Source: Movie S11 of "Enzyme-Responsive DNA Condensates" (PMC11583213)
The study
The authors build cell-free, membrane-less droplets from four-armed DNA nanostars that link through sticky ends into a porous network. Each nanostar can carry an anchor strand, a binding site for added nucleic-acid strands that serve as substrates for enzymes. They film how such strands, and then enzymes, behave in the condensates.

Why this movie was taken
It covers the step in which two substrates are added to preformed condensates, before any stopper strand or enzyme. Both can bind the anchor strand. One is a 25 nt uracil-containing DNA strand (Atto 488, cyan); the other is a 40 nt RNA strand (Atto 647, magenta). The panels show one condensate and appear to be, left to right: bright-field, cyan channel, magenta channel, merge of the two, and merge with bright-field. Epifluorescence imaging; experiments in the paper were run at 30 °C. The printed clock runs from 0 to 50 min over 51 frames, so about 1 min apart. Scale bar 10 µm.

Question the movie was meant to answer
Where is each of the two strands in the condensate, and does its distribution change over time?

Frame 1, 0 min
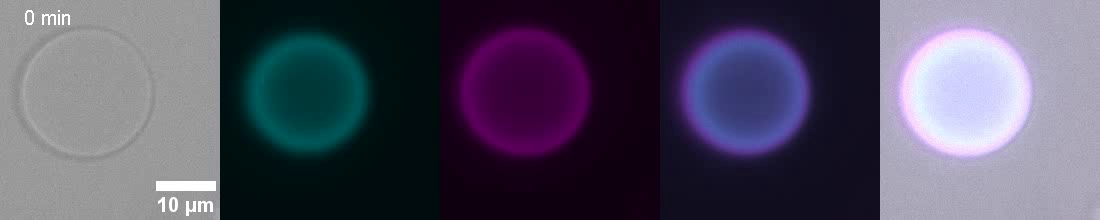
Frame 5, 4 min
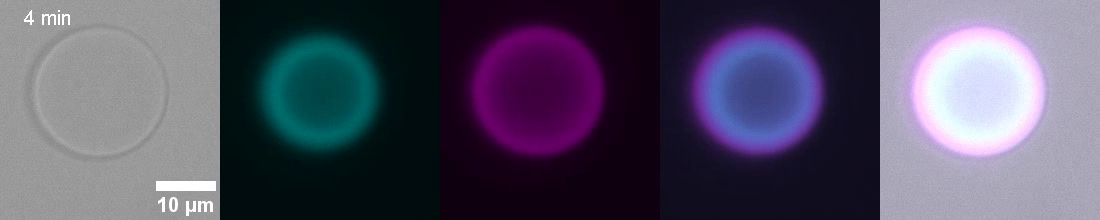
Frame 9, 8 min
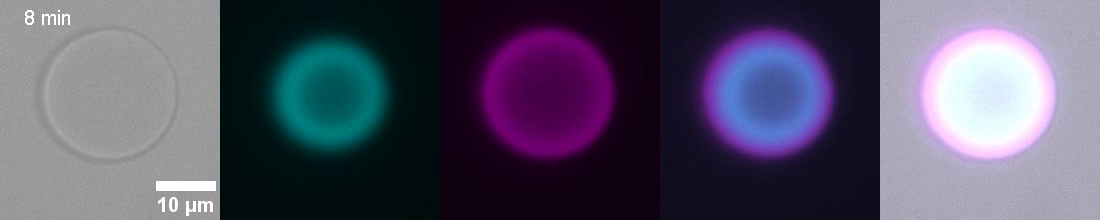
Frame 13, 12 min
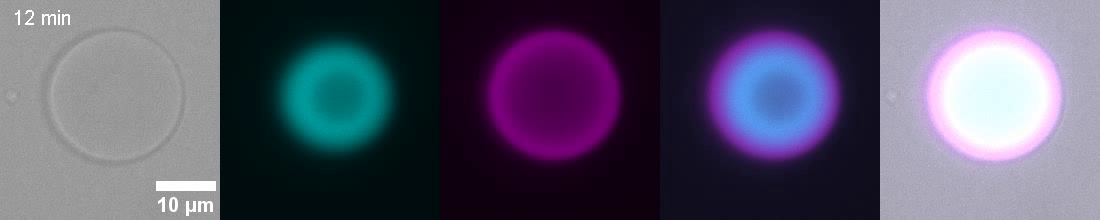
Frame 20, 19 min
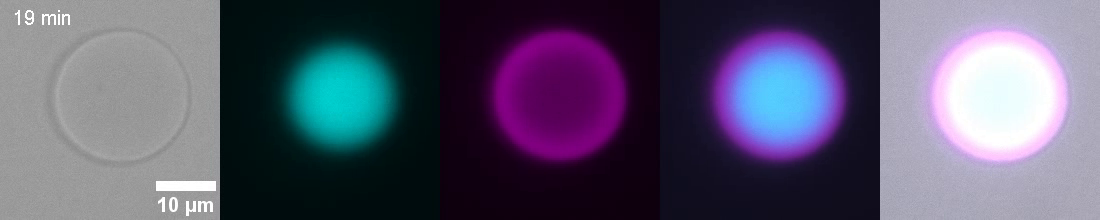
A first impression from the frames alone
RNA's advance slows about twofold just when the DNA core fills, more than a thickening shell predicts. The notes' rounded radii (droplet about 11 µm; DNA edge about 10, 9.5, 9.1, 8.8 and 8.3 µm at 0, 4, 8, 12 and 19 min, then about 7.3 µm at 50 min) can be put into the standard shrinking-core expression for a diffusion-fed front, which already allows for shell thickening and spherical geometry. It rises nearly linearly at about 0.007 per min until 19 min, then at about 0.003 to 0.004 per min. The change coincides with loss of the DNA-poor core. Before 19 min RNA was already replacing bound DNA, so the need to displace DNA does not by itself explain the change. Guess: free inner anchors acted as a sink for released DNA; once they were full, released DNA lingered and rebound, slowing net exchange (product inhibition). Falling free RNA concentration is an alternative, as is a measurement bias, since a half-maximum edge shifts when a hollow shell becomes a filled ball.

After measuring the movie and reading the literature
Apparent slowdown of RNA front is optical
In the one droplet filmed, the RNA rim only seems to slow down abruptly when the DNA core fills, because the blurred edge of a closing hollow ball appears to retreat faster than it really does; the RNA signal itself rises smoothly through that moment.

The decisive test, droplets of different size loaded with these two strands, cannot be run: the paper offers one such movie of one droplet. What follows concerns that droplet, plus one related movie.

In it a short DNA strand fills a porous droplet from the outside in while a longer RNA strand follows and displaces it. The first reader saw the border slow about twofold just when DNA reached the centre, and guessed that released DNA, with no empty sites left, began to compete with RNA.

The break is in the raw edge: 0.67 px/min before filling, 0.18 after, a 2.4-fold drop in the shrinking-core expression. But it depends on the ruler. The half-maximum and steepest edges slow; a fixed brightness level speeds up, from 0.10 to 0.19. Simulated blurred shells with an outer edge moving at a constant 0.20 px/min come close to all three results, because the brightness peak rises as the hollow closes; a true twofold drop misses the fixed-level edge. With very little blur the bias in the steepest edge would be too small, but the calibration prefers wide blur. The reader had listed this bias as an alternative.

RNA signal gives a separate reading. It rises ever more slowly but smoothly: 0.0152 per min before filling, 0.0120 during, 0.0105 after. A hinge at 19 min adds nothing, while the same test finds the break in DNA signal. A halved driving force fits worse than none.

Some results do not favour my reading. Depending on the unknown full load, a step of 0.69 to 1.02 is allowed, and at one load 0.84 fits better than no step. The blur-corrected edge is faster in the first minutes than after filling, but slows well before filling, and its fits are poor near 18 min. Feeding RNA-derived radii through the model gives a break that is mostly too strong.

In S9 (one droplet) a 25 nt strand fills the core at 20 min and 40 nt RNA uptake is 0.0198 per min around filling and 0.0194 after it. Fading in arrested S12 is 4-6% an hour.

The gentle slowing that remains probably reflects a thicker shell and falling RNA, supplied at the anchors' own 200 nM; this cause is inferred. The printed sequences leave DNA a foothold for rebinding (inferred), which is untested. The paper shows this step as images only; the group's 2022 work models such fronts, blur included. I judge the abrupt twofold break an imaging artefact.

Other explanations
1. Product inhibition once free inner anchors are full (reader's guess). For: in the printed sequences about 11 anchor bases pair only with the 25 nt DNA, and the RNA matches only about 29 nt of this anchor, so released DNA might rebind (my inference from sequence; a printing error is possible). Against: no break in RNA load, none in S9, though S9's strands are nested and rebinding is weaker there. Not directly tested. About 4% as cause of the break.

2. RNA depletion. For: RNA, DNA and anchors are each 200 nM, so RNA has no excess. It predicts smooth slowing, as seen in RNA load. Free RNA was not measured by me. About 60% as a contributor to the smooth slowing; about 5% for the abrupt break.

3. Bleaching or focus drift. In arrested S12 (one droplet) cyan falls about 4% and magenta 6% in 60 min; magenta outline stays 65.6-66.6 px. About 2%.

4. Display clipping. Peak 223 of 255. About 1%.

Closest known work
PMC9523701 (opened; results on patterning and modelling read): same group's 2022 paper. Same: a short strand fills a DNA condensate and a 40 nt strand displaces it, two inward fronts, fitted by a reaction-diffusion model that includes optical blurring (N = 23 condensates with two strands). Differs: strands in excess, confocal imaging, displacement one-way. It reports residuals and slower diffusion with more strands, not a speed change at core filling. PMC11583213 (source, opened). Searches in checks gave no closer hit by title and opening; none of those opened. What is left as new: nothing beyond a caution about peak-linked edges in epifluorescence of hollow balls.

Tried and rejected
Free-density hollow-ball fit failed on first frames (density hit its bound); density then fixed from filled frames. Steepest-gradient edge tried as an unbiased edge; simulation showed it is biased too. Magenta shell fit kept rms 2-5.6 and is supporting only. Fixed-panel S9 totals jumped at 36-48 min; a droplet-centred measure removed this. S9 uptake falls to 0.016 per min at 36-48 min, well after filling. S1 totals are uneven, so only a loose control.

